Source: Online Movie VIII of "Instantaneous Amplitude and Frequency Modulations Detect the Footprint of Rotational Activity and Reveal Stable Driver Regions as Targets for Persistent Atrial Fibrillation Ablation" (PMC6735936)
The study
The authors develop algorithms that analyse amplitude and frequency modulation in single signals during persistent atrial fibrillation, and test them in sheep hearts, simulations, pigs and patients.

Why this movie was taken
It is probably part of the test of single-signal detection of rotational activity against optical phase mapping. An explanted, Langendorff-perfused sheep heart with persistent atrial fibrillation, induced by high-rate atrial pacing, is stained with the voltage dye Di-4-ANEPPS and treated with blebbistatin to stop contraction. The epicardium of the left atrial free wall is filmed. Colours appear to show the phase of the optical action potential (no colour key in the frames); corners are masked. White marks are either phase singularities or pixels the algorithm tags positive (unsure which). One panel; printed clock 0 to 5000 ms, about 10 ms per distinct image. No scale bar; mapped pixels are about 0.43–0.62 mm apart (80 × 80 grid).

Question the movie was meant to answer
How does electrical activation travel over this surface during fibrillation, and where and when do the white marks appear relative to it?

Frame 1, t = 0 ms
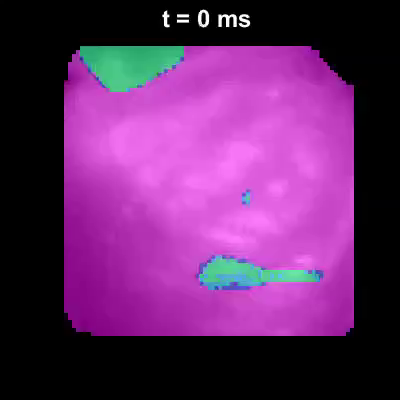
The left atrial wall is a thin, branching sheet of myocytes coupled by gap junctions. Sodium current depolarises each cell, calcium current sustains its plateau, and potassium currents repolarise it, leaving a refractory interval that keeps a wave from turning straight back. Normally one wave from the sinus node crosses the sheet. In sheep kept in fibrillation by rapid pacing, other work shows shortened action potentials and fibrosis, which let waves break and rotate. Di-4-ANEPPS reports membrane voltage and blebbistatin uncouples contraction, so phase should show where each patch stands in its cycle. The experiment asks whether single-site signals can reveal rotation, around a point where all phases meet.

At 0 ms nearly the whole epicardium is assigned one phase, and only a patch at one margin, an elongated island and a tiny spot hold another, with almost no intermediate phases between. Atrial conduction, usually about 0.5–1 m/s, would need tens of milliseconds to cross these few centimetres, so a propagating wave should leave a graded band. This two-state pattern probably reflects unreliable phase at the start of the recording, though near-synchronous activation from below cannot be excluded. I see no white mark and no convergence of phases, so rotation cannot be judged yet.

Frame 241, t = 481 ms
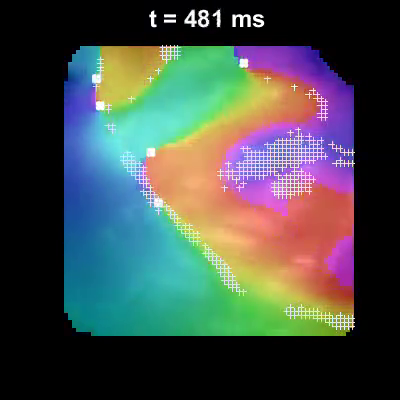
Activation now crosses the left atrial wall as graded, curved fronts that break. From 10 ms the sheet shows a continuous range of phases, which supports reading the two-state pattern at 0 ms as a start-up artefact. Solid squares sit where phases converge, so they are probably phase singularities. One in the upper half keeps a clockwise order for about 420 ms, drifting toward the right margin and back. The upper wall around it cycles every 125–130 ms but the central-right tissue below it takes about 160 ms, so it may mark a border where two regions slip past each other rather than an anchored rotor. A counterclockwise partner is present near the right margin by 251 ms. At 401 ms the two flank a narrow band of steep phase change, and by 441 ms both are gone, probably by annihilation. By 481 ms five others lie along the left and upper wall.

The crosses behave differently: patches persist while phase sweeps through them, and some are present by 10 ms, so they probably mark pixels tagged over several beats, including beats still to come. By 240 ms one set forms a long oblique line. At 481 ms phase jumps almost half a cycle across it within about 3–4 mm, and a singularity sits on it. Slow conduction or block there, from fibrosis or refractory tissue, could modulate local signals without rotation.

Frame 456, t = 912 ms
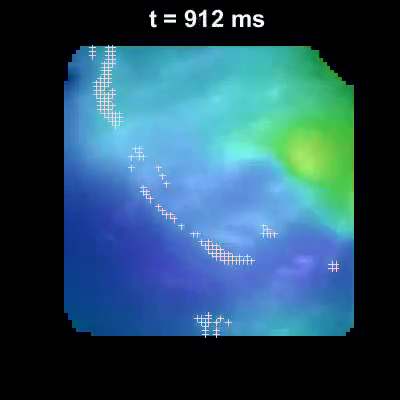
Fibrillation on this wall has become briefly more organised: the broken waves give way to more coherent activation. Through 701 ms four to six singularities remain. A counterclockwise one seems to slip down the oblique boundary from 481 ms, if it is the same one, which suggests a wave end moving along a line of block. By 762 ms it lies at the lower right beside a clockwise one, and by 772 ms I see none, so opposite-handed wave ends probably met and annihilated. The left side also slows, taking about 160 ms for one beat, close to the centre's pace, and later waves probably find recovered tissue. Around 792–812 ms activation leads in the lower right and spreads leftward and upward. By 912 ms phase grades smoothly across most of the sheet, with the lower left ahead and the upper right margin last.

The abrupt oblique boundary has also gone: phase changes by less than a tenth of a cycle across it. Block there therefore probably depended on refractoriness or slow conduction at the time, rather than on a fixed scar alone.

The dense tagged patch near the right margin vanishes by 772 ms along with the singularities. Yet a line close to the old boundary is tagged at 842 and 912 ms in smoothly graded tissue, so a tag does not require a singularity at that instant.

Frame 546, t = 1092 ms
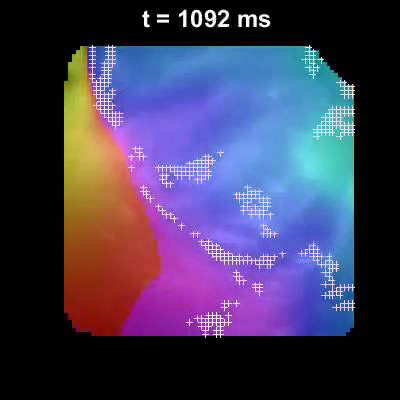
Activation now sweeps the left atrial wall as repeated, unbroken waves. By 972 ms one has left the left margin and passed mid-field, by 1002 ms only a pocket at the right margin lags, and by 1092 ms the next is entering from the left. Left tissue repeats its phase after about 130–140 ms, the central tissue after about 160 ms, so even these orderly waves do not keep the two in step. Crossing takes roughly 60 ms, or 0.6 to 0.8 m/s, normal for atrium. The source lies off-field, a focus or a rotor; I see no singularities here.

The moving sharp edge is only where displayed phase wraps, and true phase changes gently across it, unlike the half-cycle jump at the oblique line at 481 ms. At 1092 ms, though, phases crowd along the tagged strip in the upper left, suggesting slow conduction there.

Several tagged patches appear around 1000 to 1032 ms, then stay fixed as the wave passes. The tags probably update stepwise from windowed signals, flagging modulation without visible rotation at this moment.

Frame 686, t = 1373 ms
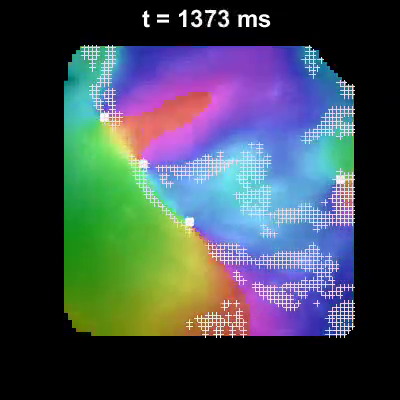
Conduction from left to right across the left atrial wall is failing again, along the oblique line where the sheet broke earlier. Left of that line myocytes now cycle about every 120–125 ms, while the central tissue beyond it takes about 150 ms, so its lag grows. By 1253 ms two singularities of opposite handedness bracket the middle of the line, and by 1373 ms phase grades the opposite way between them, as expected if that segment delayed or dropped a beat.

Another singularity, counterclockwise, stays near the upper left from 1102 to 1373 ms. That is about two cycles and fits a wave pivoting at the end of the block, although passive dissociation could look similar.

Because block returns at this site, rate-dependent refractoriness probably acts on a local weakness, perhaps fibrosis or fibre orientation.

Tags lay on the upper strip before its singularity appeared, and at the right margin by 1323 ms, before one there at 1373 ms. Many others spread over tissue that holds none at this stage.

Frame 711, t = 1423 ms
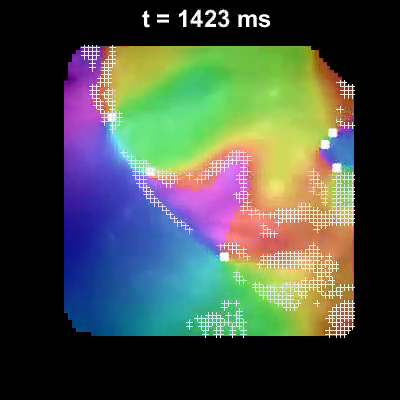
Activation gets past the line of block through a gap and around its lower end, then closes on the sheltered tissue from two sides. Between the upper and middle singularities, phases run continuously across the line and a wave fans out toward the upper right, elongated perhaps by fibre direction, although breakthrough from deeper layers could contribute. It then bends down around a central pocket that still lags at 1423 ms, while another arm enters below the lower singularity.

Those two arms curl oppositely, clockwise at the middle singularity and counterclockwise at the lower one. This resembles the start of figure-of-eight re-entry, but under half a cycle has passed and I do not see the pocket re-excite tissue to the left. The lower wave end slides about 6–8 mm along the line in 50 ms, roughly 0.12–0.17 m/s, so block is extending.

Tags stay mostly fixed until 1413 ms, then thin to trace the pocket's edge, where phases crowd. They probably flag delayed conduction as well as pivots. The three new singularities at the right margin are too brief to interpret.

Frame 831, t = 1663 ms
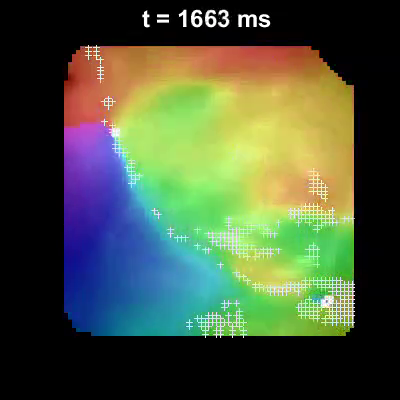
The broken pattern on the left atrial wall gives way for about two beats to a wave that turns counterclockwise around the upper end of the oblique line. Activation runs down the left side, crosses the line below the pivot, rises through the central tissue and returns along the top. The singularity there shifts only a few millimetres over these two cycles and has kept its handedness since 1102 ms. The two sides are not locked, however: left tissue repeats every 116–118 ms, the upper wall about every 130 ms and the central tissue nearer 160 ms. Re-entry is likely, but passive dissociation stays possible, and whether this pivot drives the rest or is itself driven is unclear.

The figure-of-eight did not complete. The pocket lost a beat, then followed the left side by 1543 ms, while its opposite-handed wave ends drifted right and were gone by 1583 ms, probably by annihilation or exit.

Tags still trace the pocket's old edge at 1623 ms, after the wave ends have left it, so tags can outlast the disturbance. They also cover the lower right before a singularity cluster appears there at 1663 ms, too new to interpret.

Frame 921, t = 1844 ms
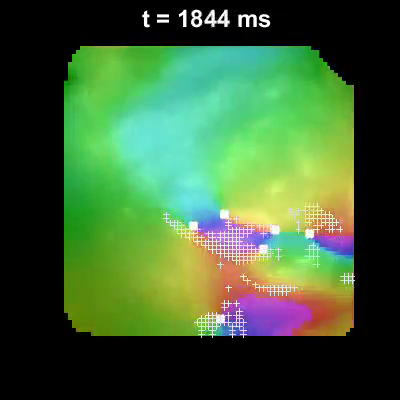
The single turning wave on the left atrial wall breaks up as the mismatch across the oblique line widens. Left of the line myocytes still cycle just under every 120 ms, but the central and upper right tissue slows to about 150 ms and loses step. Slower recovery or failed conduction probably explains the mismatch.

The counterclockwise pivot appears to slip about 10–15 mm down the line between 1693 and 1723 ms, then lingers near its lower end, now facing a clockwise partner. Activation enters through the tagged strip between them, curls up into the centre, and spreads left and right. This again resembles figure-of-eight re-entry, but a full circuit is unproven.

By 1784 ms an abrupt phase mismatch crosses above the strip, and by 1814 ms more singularities line it, suggesting block has reoriented. A separate clockwise singularity sits at the lower border from 1764 ms.

The strip was tagged before its pivots arrived, while upper-left tags fade about 100 ms after theirs left, so tags both lead and outlast pivots, as expected if each covers a run of beats.

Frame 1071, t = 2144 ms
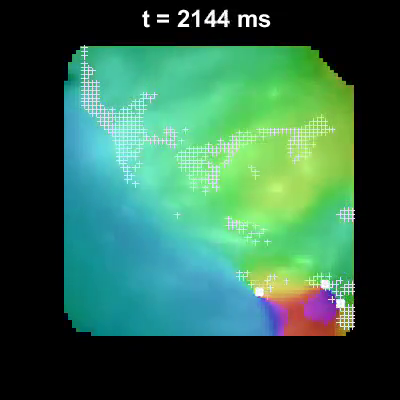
The left atrial wall has regrouped into a broad wave, with breakup confined mostly to the lower right. The midfield pivots give way by 1894 ms to a clockwise singularity near the right margin and a counterclockwise one below it. Phase order through 1994 ms indicates activation running leftward between them, then fanning up and left. The clockwise pivot, already there at 1784 ms, lasts about 310 ms, or two cycles, drifts rightward a few millimetres and is gone by 2104 ms, which fits a brief re-entrant turn leaving the field.

From 2044 ms the left side leads again. It now cycles every 135–140 ms against about 150 ms centrally, so it gains on each beat and probably captures the centre. The lower right stays out of step, near 155 ms. A second clockwise singularity stays on its left border throughout, creeping up from the lower margin, so persistent block or slow conduction there probably lets the two regions slip past each other.

By 2144 ms tags cross the smoothly graded upper wall without singularities. They may register the recent change in wave direction or timing rather than rotation at that moment.

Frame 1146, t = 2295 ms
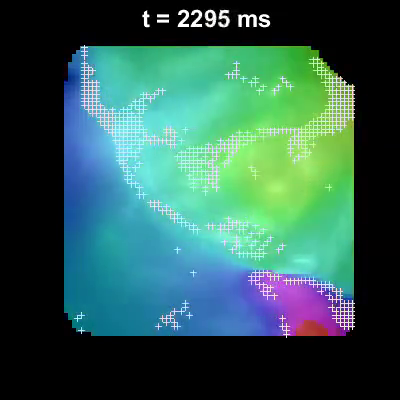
The left atrial wall now activates nearly one-to-one: left and central tissue both repeat after about 140–145 ms, supporting the capture I suggested. A broad wave spreads from the left, while tissue at the right margin runs ahead of the gap between them at 2224 ms, so it probably has a separate entry or deep breakthrough. Both arms close on a late central-right pocket by 2265 ms.

The lower right rejoins by a phase slip. The clockwise singularity at its upper left corner has by 2244 ms kept its handedness for over three cycles since 1764 ms. Yet the tissue it borders cycles near 155 ms against about 140 ms outside, so slip explains it better than a rotor driving the wall. All singularities are gone by 2265 ms, probably by annihilation with a counterclockwise one nearby, and at 2295 ms phase grades smoothly into the left tissue, with the lower margin leading. The upper edge stays abrupt, suggesting persistent slow conduction or block.

Tags now outline that edge without singularities, and others appear along the oblique phase gradient and upper right margin, again indicating timing disturbances rather than rotation alone.

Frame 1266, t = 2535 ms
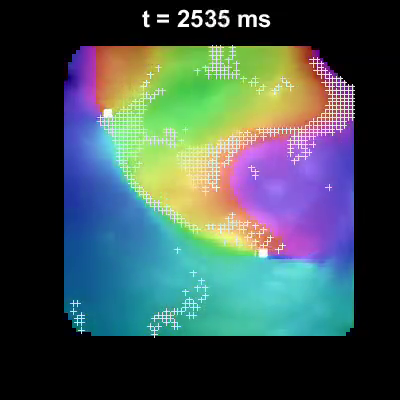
The capture I described at 2295 ms did not last. Tissue left of the oblique line now cycles every 120 ms while the central-right tissue takes about 150–160 ms, so the left gains roughly half a cycle on it in 240 ms. Slower recovery beyond the line probably lets it skip beats. By 2535 ms phases crowd along the line, suggesting slow crossing. Opposite-handed singularities sit at its ends: a counterclockwise one in the upper left from 2465 ms and a clockwise one on the lower border. Activation passes between them, fans right and curls back along the top left, with the central-right pocket late.

The border of the lower right holds a clockwise singularity from about 2305 ms, over one cycle, but it hops several millimetres along the border near 2365 and 2480 ms. The lower right is also in step with the left by 2495 ms. Both fit passive phase slip, so figure-of-eight re-entry remains unproven.

Tags marked the oblique strip before its pivot appeared, yet the abrupt lower-right border is untagged by 2535 ms, so tags also miss some present mismatches.

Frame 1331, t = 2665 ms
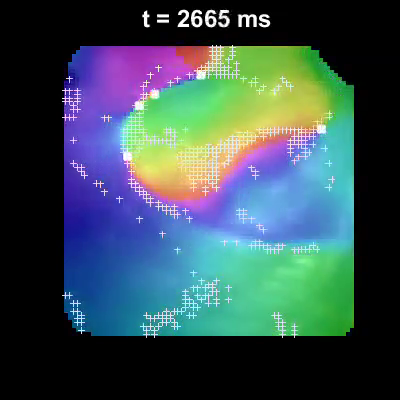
Activation now enters the central tissue mainly through a gap about 5–9 mm wide at the upper part of the oblique line. From 2605 ms an elongated region beyond the gap leads its neighbours, so the wave probably spreads from there along fibres, although deep breakthrough could contribute. A clockwise singularity forms below the gap, opposite the persistent counterclockwise one above. By 2665 ms phases fan right and curl back along both sides, again resembling figure-of-eight re-entry; the lower arm is too new to prove it.

Further down the line, opposite-handed singularities converge at 2625 ms and are gone by 2645 ms, probably by annihilation. The central-right pocket then joins the lower tissue smoothly, so it probably slipped a beat. Upper central tissue now repeats after about 130 ms, so the mismatch with the left has narrowed.

At the upper right margin, phase stalls from about 2605 ms, suggesting delayed recovery or activation. A singularity appears there by 2645 ms, yet its dense tags vanish by 2665 ms, so tags do not report rotation at that instant.

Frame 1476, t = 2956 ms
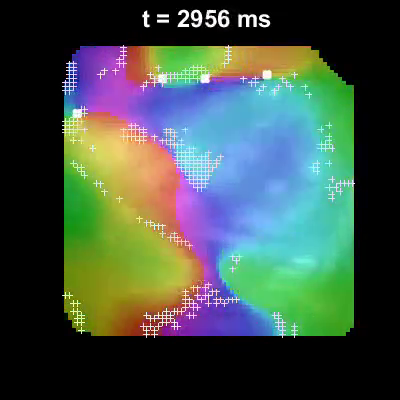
The left atrial wall sustained a clockwise turning wave for about two beats, then returned to a broad left-to-right wave. The clockwise singularity on the oblique line stays within a few millimetres from 2665 to 2906 ms. Activation crosses above it, turns down into the central tissue and, by 2856 ms, grades back into the left side. A counterclockwise partner starts at the right margin, so this is the most complete figure-of-eight pattern so far. However, left tissue still cycles near 120 ms and central-right tissue near 145 ms, so phase slip may contribute.

The partner appears to retreat along the block edge, about 12–17 mm between 2766 and 2856 ms, probably as tissue recovered. Both pivots are gone by 2956 ms, probably by annihilation. Crowded phases suggest slow crossing at the line, while the top strip falls out of step.

Tags on the upper-right edge clear by 2856 ms as the edge shifts, but the central patch, tagged before its pivot arrived, outlasts it.

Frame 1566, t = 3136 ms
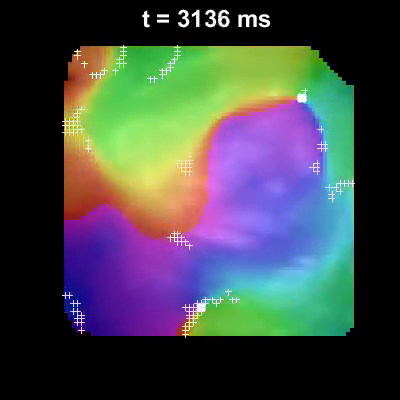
Tissue around the upper right of the left atrial wall completes about one counterclockwise turn. From 2986 to 3136 ms one singularity keeps its phase order; it jumps about 5–7 mm toward the right margin by 3046 ms, then stays within a few millimetres. Activation runs along the top, down into the central tissue, slowly across the crowded right edge and back up. Cycles around it still range from about 120 ms along the top to 160–170 ms in the centre and at the right edge, so re-entry and phase slip both remain possible, and one turn does not prove it drives the rest.

The block has also moved. Upper-left tissue, formerly fast, now takes 140–150 ms, while left and lower-left tissue speeds up to about 105–110 ms, so the left side is no longer uniformly fast. The upper left probably drops a beat: opposite-handed singularities approach along the new border and are gone by 3076 ms, probably by annihilation. A clockwise singularity appears at the lower border by 3086 ms.

Tags marked that border by 2956 ms, before the slip. Tags also lay along the turning pivot's early path at 2976–2996 ms, then thinned to a few beside it by 3136 ms while it persisted, so tags lead pivots and can lapse before they end.

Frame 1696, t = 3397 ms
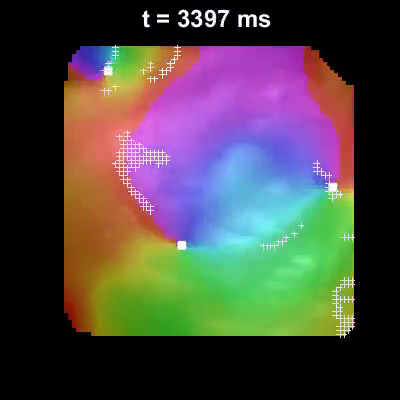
The left atrial wall now shows its clearest figure-of-eight re-entry. The counterclockwise pivot slides about 8–12 mm down the right margin by 3226 ms, while the clockwise one moves up from the lower border to near the lower end of the oblique line. Both then stay within a few millimetres, some 18–26 mm apart, for 170 ms. The front enters the central pocket from above and left at 3267 ms, descends to the line between the pivots by 3307 ms, and splits below them by 3357 ms. By 3397 ms its arms have climbed both sides and are closing on the upper wall.

That is roughly one turn in 130 ms. Left tissue keeps that cycle, but the centre, upper wall and lower right take about 150 ms and a lower-left patch drops a beat. Locking is therefore incomplete, and slip or an off-field driver remains possible.

Tags below the clockwise pivot precede it, then vanish by 3397 ms while it persists. New oblique tags appeared by 3307 ms in smoothly graded tissue, where no pivot explains them at this moment.

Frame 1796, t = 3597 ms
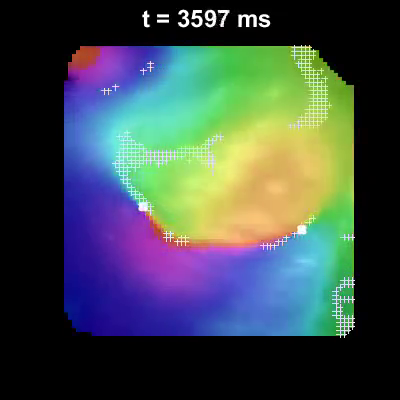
The figure-of-eight re-entry on the left atrial wall persists and quickens, now spanning about two turns. Activation leaves the central pocket across the line between the pivots, splits below, and climbs both sides to re-enter from above, clockwise around the left pivot and counterclockwise around the right. The left now repeats in about 117 ms, the upper wall in about 130 ms and the centre in about 138 ms. All have sped up, but their order is unchanged and the lower right still takes about 155 ms, so locking stays incomplete and slip is not excluded.

The block remains mobile. The right pivot slides about 9–13 mm inward by 3527 ms, then partly back, probably because the slower lower right delays that arm. The left pivot moves 6–9 mm up the oblique line from 3497 ms. The top-left corner slips into step by 3567 ms and now leads the upper wall, so an off-field input remains possible.

Both pivots move onto lines tagged beforehand, perhaps recurring slow conduction. By 3597 ms, dense new tags at the upper right cover smoothly graded tissue that holds no pivot yet.

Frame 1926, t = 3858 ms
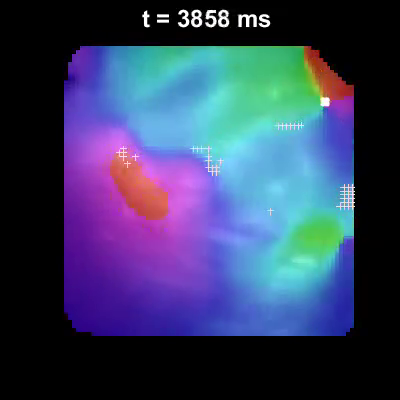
The figure-of-eight re-entry on the left atrial wall ends here. Central-right tissue slows to about 170–180 ms per beat while left and upper tissue keep about 115–130 ms, so it falls behind and by 3858 ms has lost most of a beat, now grading smoothly into the upper wall. Slow recovery probably made it skip.

The counterclockwise pivot slides toward the right margin and is gone by 3727 ms. The clockwise pivot climbs 6–9 mm along the oblique line by 3687 ms and stays there until about 3808 ms; if it is the same one throughout, it has lasted about 720 ms, over five cycles. An opposite-handed pair appears along the slipping border by 3737 ms. Its counterclockwise member comes to face the old pivot by 3768 ms, and both vanish by 3858 ms, probably by annihilation. Its clockwise partner remains at the upper right, for under a cycle. Tissue on the oblique line now leads its surroundings, perhaps by breakthrough.

Upper-right tags preceded that singularity by about 150 ms and cleared while it persisted. A tag can therefore anticipate a pivot, so smooth phase at the moment of tagging does not by itself make the tag false.

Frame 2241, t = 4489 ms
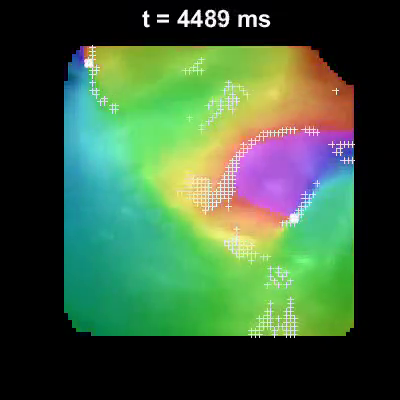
Losing the figure-of-eight lets the left atrial wall reorganise for about two beats before it breaks again. The upper-right singularity goes first, and through 4168 ms broad waves spread from left to right without pivots. The lower right then lags increasingly, and from 4218 ms a clockwise singularity sits at its border. By 4389 ms the lower right is back in step with the left, probably after skipping a beat.

A clockwise singularity, perhaps the same one 7–11 mm higher, now lies between the lower right and the central-right pocket and stays there to 4489 ms. The pocket cycles near 150 ms against about 130–135 ms on the left, so by 4489 ms it trails by over half a cycle and phases crowd around it. Slow recovery again fits. Even if this is one singularity lasting about two cycles, the regions beside it slipped in turn, so re-entry is not established.

Tags marked the pocket's lower edge by 4068 ms, while phase was smooth, about 300 ms before the pivot reached it. This supports a forward-reaching window or recurrent weakness there. The top-left singularity, also on pre-tagged tissue, is too new to interpret.

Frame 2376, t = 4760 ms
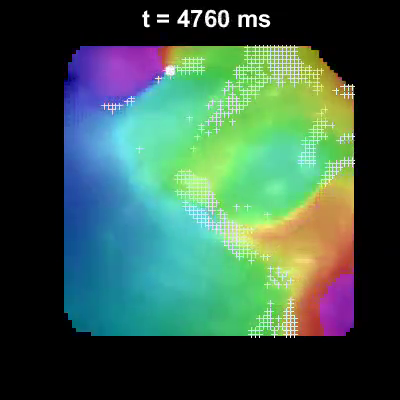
The central-right pocket has skipped a beat, so the pivot left open at 4489 ms now looks more like phase slip than re-entry. The pocket cycles near 190 ms against about 128 ms on the left. The clockwise singularity on its border is gone by 4579 ms; by 4629 ms two bracket the last abrupt segment of its lower-left edge, and both vanish by 4669 ms, probably by annihilation. The pocket then grades smoothly into its surroundings. The lower right has slowed instead, to about 160 ms, trailing the left by over half a cycle at 4760 ms, with phases crowded along its upper border.

The top-left singularity, by contrast, stays counterclockwise for two turns while sliding about 10–14 mm rightward. The corner, left and upper wall share its 120–130 ms cycle, favouring a drifting re-entrant wave, although an off-field driver remains possible.

Tags preceded this pivot along parts of its path, and the old ones clear behind it. Dense upper-right tags at 4760 ms again cover smoothly graded tissue.

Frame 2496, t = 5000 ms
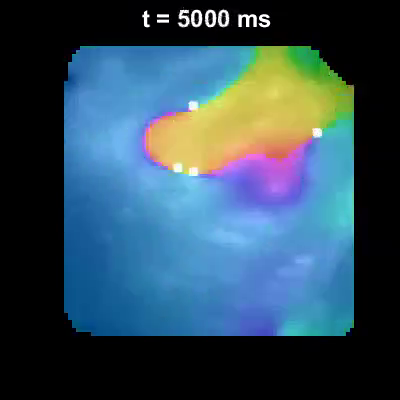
Until the last moments, the left atrial wall keeps fibrillating through beat skipping and brief turning waves, with no stable driver visible. The lower right cycles near 160 ms against about 120–130 ms on the left, and is nearly back in step by 4960 ms, probably after losing a beat. The top-left pivot outlasts two turns but is gone by 4880 ms, perhaps over the upper border.

By 4960 ms, activation surrounds the late central-right pocket, with a clockwise singularity at its lower left and a counterclockwise one at its right. The left one has stayed within a few millimetres for about 200 ms, over one cycle, but the right one for only about 100–130 ms. This repeats the earlier figure-of-eight layout for about one shared cycle at most, too little to prove re-entry.

At 5000 ms, most tissue abruptly shares one phase, as at 0 ms. This is probably an end-of-recording phase artefact, so I would not interpret its four singularities.

The right-edge tags preceded their pivot by roughly 150–200 ms, while dense upper-right tags never gained one before the end. All tags vanish at 5000 ms; none were shown at 0 ms either, so both end points are probably unanalysed.

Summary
The left atrial wall is an electrically coupled myocyte sheet in which a wave turns only where neighbouring tissue is refractory or conducts poorly. After an unreliable phase map at 0 ms, it fibrillates with several pivots until 762 ms, one of them clockwise for about 420 ms. Broad left-to-right waves then cross it by 972–1092 ms. Conduction fails again along an oblique line by 1253 ms. Thereafter left tissue mostly cycles every 105–140 ms and central-right tissue every 140–190 ms, so the centre repeatedly falls behind, probably skips a beat and briefly regains step. Singularities come and go on these borders: about half are gone within 120 ms, but a few keep their handedness for 350–720 ms while drifting. The clearest re-entry is a figure-of-eight from about 3226 to 3597 ms, spanning roughly two turns without its regions fully locking; it ends by 3858 ms as the centre slows. Broad waves return around 3968–4168 ms, then the wall breaks again. I see no stable driver, though one outside the field or deeper in the wall remains possible. The uniform phase at 5000 ms is probably an end artefact.

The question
Partly answered. Activation alternates between broad waves (972–1092, 3968–4168 ms), waves squeezing through gaps in block (1423, 2665 ms) and brief turning (3226–3597 ms). Solid squares sit where phases converge with a definite handedness, so they are singularities; they appear mainly along block lines and often vanish, probably in pairs. Crosses form patches and lines that stay fixed while waves pass. At any moment about 92% of singularities have a cross within roughly 2 mm, against about a third by chance. The link leans forward in time: 84% of those sites are already tagged 200 ms earlier, but only 44% are 200 ms later. About half the tagged area gains a nearby singularity within the next 300 ms, against 16% by chance, so tags are sensitive but also cover much tissue with no rotation on this surface. The study's supplement bases its criteria on runs of cycles with rising frequency and amplitude modulation. The settings used here are not shown, so accuracy cannot be judged fully.

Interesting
1. Block recurs along the oblique line (481, 1283, 2535 ms), with a jump of up to about half a cycle across a few millimetres, but disappears by 912 ms. This could mean rate-dependent refractoriness acting on a local weakness such as fibrosis or a fibre-angle change. Recurrence is clear; the cause is a guess. Pacing the wall at several rates, then sectioning it for fibrosis and fibre direction, would test this.

2. Left tissue usually cycles faster than the centre, and even singularities lasting several cycles often lie between regions that slip past each other. Many may therefore result from a mismatch in recovery and not drive fibrillation; in other work, block lines also produce false singularities (PMC13705599). I am moderately sure. Mapping refractory periods, filming the endocardium simultaneously and slowing the left side by local cooling could separate drivers from passengers.

3. Tags often precede pivots by 150–300 ms, and they are already present at 10 ms. They may detect slow conduction before waves break, or the analysis may mark a whole run of beats once it is known, which the early tags favour. Rerunning the algorithm with past-only windows, against location-shuffled tags, would separate the two.

